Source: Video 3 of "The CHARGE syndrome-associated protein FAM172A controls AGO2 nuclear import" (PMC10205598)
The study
The authors use cultured mouse cells to ask whether FAM172A, a protein carrying a nuclear localization signal, has a part in where AGO2, a small RNA-binding protein without such a signal, is found in the cell.

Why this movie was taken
It is one drug condition in a live-imaging series. Mouse Neuro2a (N2a) neuroblasts were co-transfected with AGO2 and wild-type FAM172A, each fused to one non-fluorescent half of Venus (bimolecular fluorescence complementation, BiFC). Green appears where the two halves have come together, so it reports AGO2–FAM172A complexes; it does not show either protein alone. Cells received leptomycin B (LMB, 2 ng/ml), which blocks CRM1-dependent nuclear export, plus ivermectin (5 µM), an inhibitor of importin-α/β. Single confocal view with only green visible; no separate nuclear marker is seen in the frames. The methods give 5 h of imaging, one image every 20 min; the file has 19 frames, so exact frame times are unsure. No clock or scale bar is visible.

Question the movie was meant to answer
How is the BiFC signal distributed between nucleus and cytoplasm over time when both drugs are present?

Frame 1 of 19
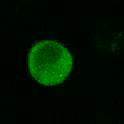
This N2a neuroblast holds most of its AGO2–FAM172A complexes in the cytoplasm at the start. BiFC signal fills a broad crescent on one side of the rounded cell and continues as a thin rim around a large, off-centre dimmer region. That region is probably the nucleus, judged by shape and size alone because no nuclear marker is shown. It is dim but not empty, so some complexes may already be inside, although out-of-focus cytoplasm could add to its signal.

AGO2 normally uses small RNAs to find target transcripts, mostly in the cytoplasm, but it also occurs in nuclei. It lacks a nuclear localization signal, so a partner such as FAM172A, which has one, could carry it through the pores on importin-α/β. CRM1 exports many cargoes, so a protein's steady-state location reflects both routes. Leptomycin B closes the CRM1 exit, which should trap whatever enters; ivermectin should hinder importin-dependent entry. If entry needs importin, the dim region should stay dim; filling would point to incomplete inhibition or another route.

Venus halves, once joined, rarely separate, so the signal tracks accumulated complexes rather than moment-to-moment binding. The small bright spot in the cytoplasm could be a local cluster of complexes, but its identity is unknown.

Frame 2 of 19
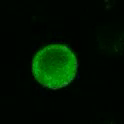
The AGO2–FAM172A complexes stay mainly cytoplasmic, and the presumed nucleus has not filled. It remains clearly dimmer than the surrounding cytoplasm, which now encloses it in a more even, slightly thicker rim while the deepest pool stays on the same side. The rounded cell has shifted and may have turned or moved relative to the focal plane, so the new outline need not mean that complexes were redistributed.

With CRM1 export blocked, any complexes entering should be retained, so the lack of filling over this step, probably about 20 minutes, fits slow entry, as expected if ivermectin is hindering importin-α/β. One interval is weak evidence: complexes held in the cytoplasm by RNA or other partners would look the same, as would leptomycin B that has not yet taken full effect.

The bright cytoplasmic spot is no longer distinct, so it either dispersed or left the plane; it was not a lasting feature here.

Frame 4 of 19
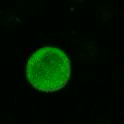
The boundary between the cytoplasmic AGO2–FAM172A complexes and the presumed nucleus is becoming less clear, though the cytoplasm still holds the stronger signal. The dim region stays distinct for most of this interval, then by its end shrinks to uneven dark patches beneath the rim, with intermediate BiFC signal across the cell's middle.

Two explanations fit. Some complexes may be entering and, with CRM1 blocked, staying inside, which would mean ivermectin slows importin-α/β entry without stopping it. Alternatively, the rounded, probably loosely attached cell has rolled, so the optical section now grazes the nucleus and includes more overlying cytoplasm. I favour the second for now: the dim region changed shape and position as well as brightness, whereas import alone should brighten a nucleus without altering its outline. Newly formed complexes could also add signal, but the cytoplasm has not clearly brightened. If entry is real, the middle should keep filling even as the cell turns; if the plane shifted, a clear dim nucleus could return.

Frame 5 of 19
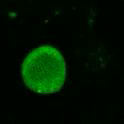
The AGO2–FAM172A complexes are still partly kept out of the presumed nucleus, which again has the outline of one broad dim region enclosed by brighter cytoplasm. The return of that outline supports the idea that the cell had rolled or the focal plane had shifted in frame 4. It does not reverse the rise in signal, however: the dim region is as bright as it was one step earlier, about two-thirds of the brightest cytoplasm, compared with about half in frame 2. With CRM1 blocked, complexes that had entered should stay, so limited nuclear entry remains possible.

The dim region blends gradually into the cytoplasmic pool on one side. A slow leak past ivermectin could produce the added signal, but so could cytoplasm above or below the nucleus in this rounded cell, and one section cannot separate them. A small bright spot now sits at the cell margin within that pool. It may be a local cluster of complexes, but nothing links it to the spot seen at the start.

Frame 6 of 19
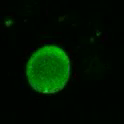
The AGO2–FAM172A complexes keep their mainly cytoplasmic distribution, and the presumed nucleus does not fill over this interval. It stays a broad dim region, slightly better defined and a little darker, with the strongest BiFC signal still in the cytoplasmic cap on one side and a gradual blend into the pool opposite.

This comparison is fairer than the earlier ones: the cell has shifted a little, but the bright marginal spot keeps its place relative to the nucleus and cap, so the cell has probably not turned much. With CRM1 blocked, steady entry should add nuclear signal, so little net entry is evident. That fits ivermectin restraining importin-α/β, but cytoplasmic anchoring of the complexes remains possible, and the small darkening shows that part of the signal seen in the dim region at frame 5 came from the optical section.

The spot is probably the same structure in both frames, perhaps a stable cluster of complexes or a vesicle.

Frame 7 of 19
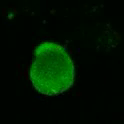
The cell is changing shape, while its AGO2–FAM172A complexes stay mostly cytoplasmic. The cytoplasmic cap now bulges at one end into a shoulder, with a notch where it meets the cell flank, and the once-round cell is more elongated. Strong BiFC signal fills the bulge, so the complexes moved with the cytoplasm. Beside the notch the bright rim nearly disappears, suggesting that the presumed nucleus lies close to the membrane there.

Actomyosin contraction pushing cytoplasm into a bleb or blunt protrusion could cause this, but blebs usually form within minutes, too fast for this sampling to follow. A roll that exposed an existing bulge is also possible. Drug stress is only a guess.

The presumed nucleus stays dim despite the deformation, which adds to the evidence against rapid import, though its border toward the opposite pool remains gradual. The marginal bright spot is fainter and slightly displaced but still opposite the cap, so it is probably the same structure.

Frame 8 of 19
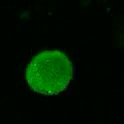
The cell has rounded up again, and the contrast between its cytoplasmic AGO2-FAM172A complexes and the presumed nucleus has fallen. The shoulder and notch are gone, leaving only a shallow dip in the cap, so the bulge was temporary: cortical tension probably drew it back, or the cell rolled it out of the section.

The middle now carries more BiFC signal while the cap looks less intense, and the dimmest part lies toward one flank. Slow entry past ivermectin, with CRM1 closed, could do this. However, the shape change and off-centre dim area also fit a tilted nucleus under more cytoplasm, as in frame 4. The marginal spot still sits opposite the cap, which argues against a large roll but not a tilt. Continued filling at a steady shape would favour entry.

Small puncta now stand out in the flank cytoplasm. AGO2 gathers in P-bodies and stress granules in other cells, but whether these are such granules is a guess; a focus change could have revealed them.

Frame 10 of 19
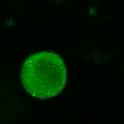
The AGO2–FAM172A complexes are still partly excluded from the presumed nucleus, which has returned as a broad dim region beneath a brighter rim. The contrast is already back at the first step and remains at the second, so the fuller middle in frame 8 was probably a tilted nucleus under cytoplasm; with CRM1 blocked, real entry should not reverse so quickly. Continued restraint by ivermectin fits, as does cytoplasmic anchoring of the complexes.

The cell is now almost circular, its cap dip gone, as cortical tension would produce in a weakly attached cell. It has probably also turned: the marginal spot, faint midway, reappears further round the edge, and the dim region extends toward the opposite flank. Either spot could be a different structure, though.

The nuclear border still fades into the neighbouring pool, so a slow leak is not ruled out. Flank puncta persist as a loose patch, which favours real cytoplasmic clusters over noise, but their identity remains unknown.

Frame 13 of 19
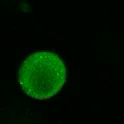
The AGO2–FAM172A complexes remain mainly cytoplasmic, well past the middle of the recording, although the presumed nucleus has changed position within the cell. The dim region moves first toward one flank, loses contrast as the cell briefly becomes less circular, then returns as a distinct area near the margin opposite its starting side, and the thickest cytoplasmic pool now lies where the rim was narrower. With CRM1 blocked, progressive import should have left a lasting rise in nuclear signal. None is evident, so continued restraint by ivermectin fits, though cytoplasmic anchoring and slow leakage remain possible.

The brightest marginal spot stays almost in place for the first two steps while the presumed nucleus swings round by more than a sixth of a turn. The cell therefore did not simply turn in the plane: a tilt, or nuclear movement inside the cell, must contribute. By the last step several spots lie along the edge and the original cannot be picked out.

A handful of discrete puncta are now scattered more widely through the cytoplasm. Complexes may be clustering, perhaps under drug stress, but a new optical section could also reveal existing clusters.

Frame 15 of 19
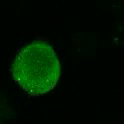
The AGO2–FAM172A complexes are still mostly outside the presumed nucleus late in the recording. Midway, the cytoplasm surrounds a central dim region on all sides with a clear outline, though the difference in brightness is modest at that step. By frame 15 the outline is softer but the dim region has darkened more than the cytoplasm, so the contrast has increased. With CRM1 blocked, net import should do the opposite; this still fits ivermectin restraining entry, without excluding cytoplasmic anchoring or a slow leak. The cytoplasm has also weakened, which bleaching, focus or loss of complexes could cause.

The presumed nucleus crosses the cell to lie near the opposite margin, leaving the thickest cytoplasm behind it. Bright spots stay along the same flank, so an in-plane turn is unlikely; the cell probably rolled about an axis near that flank, or the nucleus moved internally. The outline becomes squarer, then tapers, as changing cortical tension could produce.

The scattered puncta seen in frame 13 are now fewer, weakening my suggestion of progressive clustering; they were probably revealed by that optical section.

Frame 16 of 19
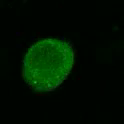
The AGO2–FAM172A complexes remain mostly outside the presumed nucleus, which stays broad and dim against the same margin, with cytoplasm enclosing it and the thickest pool still on the side with the bright spots. BiFC signal is about a tenth weaker in the cytoplasm, without a matching rise in the dim region, so bleaching, focus or loss of complexes explains the change better than import. With CRM1 blocked, this again fits ivermectin restraining entry, though cytoplasmic anchoring remains possible and the soft border toward the pool still allows a small leak.

The cell has moved about a quarter of its width and become a slanted oval, as a weakly attached cell could under drift or cortical contraction. Three spots again lie along the same flank, but they are closer together than before and could be paired with the earlier ones in more than one way. They may be the same structures seen after a tilt and a partial turn, or partly different ones. Spots recurring in the same part of the cytoplasm do favour real clusters or vesicles over noise.

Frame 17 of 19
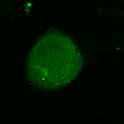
The contrast between the cytoplasmic AGO2–FAM172A complexes and the presumed nucleus has fallen sharply, mainly because the cytoplasm lost signal. The bright rim has faded almost to the level of the dim region, which has not clearly brightened and persists as a faint area near the same margin. With CRM1 blocked, import should raise nuclear signal, so this is poor evidence that entry escaped ivermectin.

The cell profile is also broader, with a softer edge. Swelling or flattening could dilute the complexes, while a section away from mid-cell could blur the edge and mix cytoplasm with nucleus; bleaching or loss of complexes may add to the dimming.

The three spots moved roughly with the cell, so it turned little. A loose, faint patch beside the brightest spot has become a compact bright one, probably by local clustering of complexes or by coming into focus. It stands out while surrounding cytoplasm dims, so uniform bleaching cannot explain everything.

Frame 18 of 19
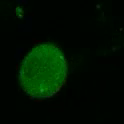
The cytoplasmic AGO2–FAM172A complexes again stand out against the presumed nucleus, though the contrast is modest. The cytoplasm has regained BiFC signal, while the dim region persists, now near one flank and grading into intermediate signal across the cell's middle. The outline is also smaller and crisper. Recovery of brightness together with a sharper edge points to a return toward a better-focused section, so the fading in frame 17 was probably mostly optical, not bleaching or loss of complexes. With CRM1 blocked, lasting nuclear filling is still not evident, which fits ivermectin restraining importin-dependent entry; the soft border leaves a slow leak or cytoplasmic anchoring possible.

The dim region and the brightest spot have shifted round the cell in the same sense, the nucleus probably further, so a partial turn combined with tilt is likely. The compact patch beside that spot has faded again, which weakens my suggestion in frame 17 of local clustering and favours a passing focus effect.

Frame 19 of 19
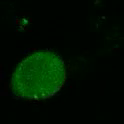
The recording ends with no concentration of AGO2–FAM172A complexes in the presumed nucleus, although its contrast with the cytoplasm is now the weakest of the recording. The dim region has become a broad, patchy area with no clear border, at about three-quarters of the brightest cytoplasm. Some entry past ivermectin, held in by the CRM1 block, could contribute. However, the cell also became a slanted oval, the spot on its far flank vanished and the brightest spot moved from inside the outline to the margin, so a tilt mixing nucleus and cytoplasm in the section is at least as likely. With no later frame, this last loss of contrast cannot be tested.

A compact spot beside the brightest one is distinct again, favouring a persistent structure passing through focus.

Across the movie, the dim region ends close to its starting brightness while the cytoplasm has lost about 30%. Uniform bleaching would have dimmed both, so either mixing or a small relative gain in the nucleus must be added. In the study's leptomycin-only movie the nucleus brightens to nearly match a cytoplasm that also brightens; no such filling occurs here, which fits ivermectin restraining importin-α/β entry.

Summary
AGO2 lacks a nuclear localization signal, so FAM172A could carry it through the pores on importin-α/β, while CRM1 may export it. Leptomycin B should trap complexes that enter; ivermectin should hinder entry. The Venus halves rarely separate once joined, so the BiFC signal reports accumulated complexes.

Times assume 20-minute steps, although 19 frames would then span 6 h rather than the stated 5 h. At the start, the neuroblast held most complexes in its cytoplasm, and the presumed nucleus was about half as bright. By about 1 h (frame 4) it had risen to two-thirds of the cytoplasm. Its outline returned at 1 h 20 min, but it darkened only at 1 h 40 min to 2 h (frames 6 and 7). Contrast fell again near 2 h 20 min (frame 8) and recovered partly at the next step. Such reversals fit cell tilt better than import. The cell bulged near 2 h, rounded up, and its nucleus later changed position. The cytoplasm weakened from about 4 h. By about 6 h (frame 19) it had lost about 30% of its starting brightness, the presumed nucleus was near its starting level, and contrast was at its lowest.

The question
The movie answers this partly. With both drugs present, the complexes stayed mainly cytoplasmic, and the presumed nucleus never became brighter than the cytoplasm. Frames 1, 2, 7, 11 and 13 show this best. The study's leptomycin-only movie looks very different: the nucleus, at first about a fifth as bright as the cytoplasm, nearly matches it by the end while the whole cell brightens. When leptomycin is combined with FAM172A lacking its localization signal, the nucleus stays dark. The present cell resembles that second case in having no large net nuclear gain, which supports importin-dependent entry that ivermectin restrains.

The limits are real. The ratio of presumed nucleus to cytoplasm rose from about 0.5 to about 0.75, which uniform bleaching alone would not produce; mixing of cytoplasm into the section probably explains much of it, but slow entry is not excluded. This cell is rounded, unlike the spread leptomycin-only cell, so out-of-focus cytoplasm weighs more. One cell per condition, one section and no nuclear marker cannot establish that ivermectin caused the exclusion.

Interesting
First, bright spots recur near one flank, and distinct puncta are more common in the second half (about two to five per frame, against none to two before). They could be AGO2-containing granules such as P-bodies, or fluorescent vesicles. I am fairly sure some persist between neighbouring frames, but not of their identity or of continuity across the movie. DCP1A (P-body) and LAMP1 (lysosome) markers, with a Venus-negative control, would test this.

Second, the presumed nucleus changes position relative to the rim and spots, especially in frames 10–15. This could be whole-cell rolling or nuclear movement driven by the cytoskeleton; I favour rolling, with low confidence. Z-stacks with DNA and membrane labels would separate them.

Third, the cell's profile is about a fifth to a quarter larger in frames 16 and 19 than at the start, while its cytoplasm is dimmer. Swelling or flattening could dilute complexes, perhaps under drug stress; bleaching or focus could contribute. Confidence is low. Volume imaging with a co-expressed inert fluorescent protein, a viability dye and vehicle-treated cells would test this.

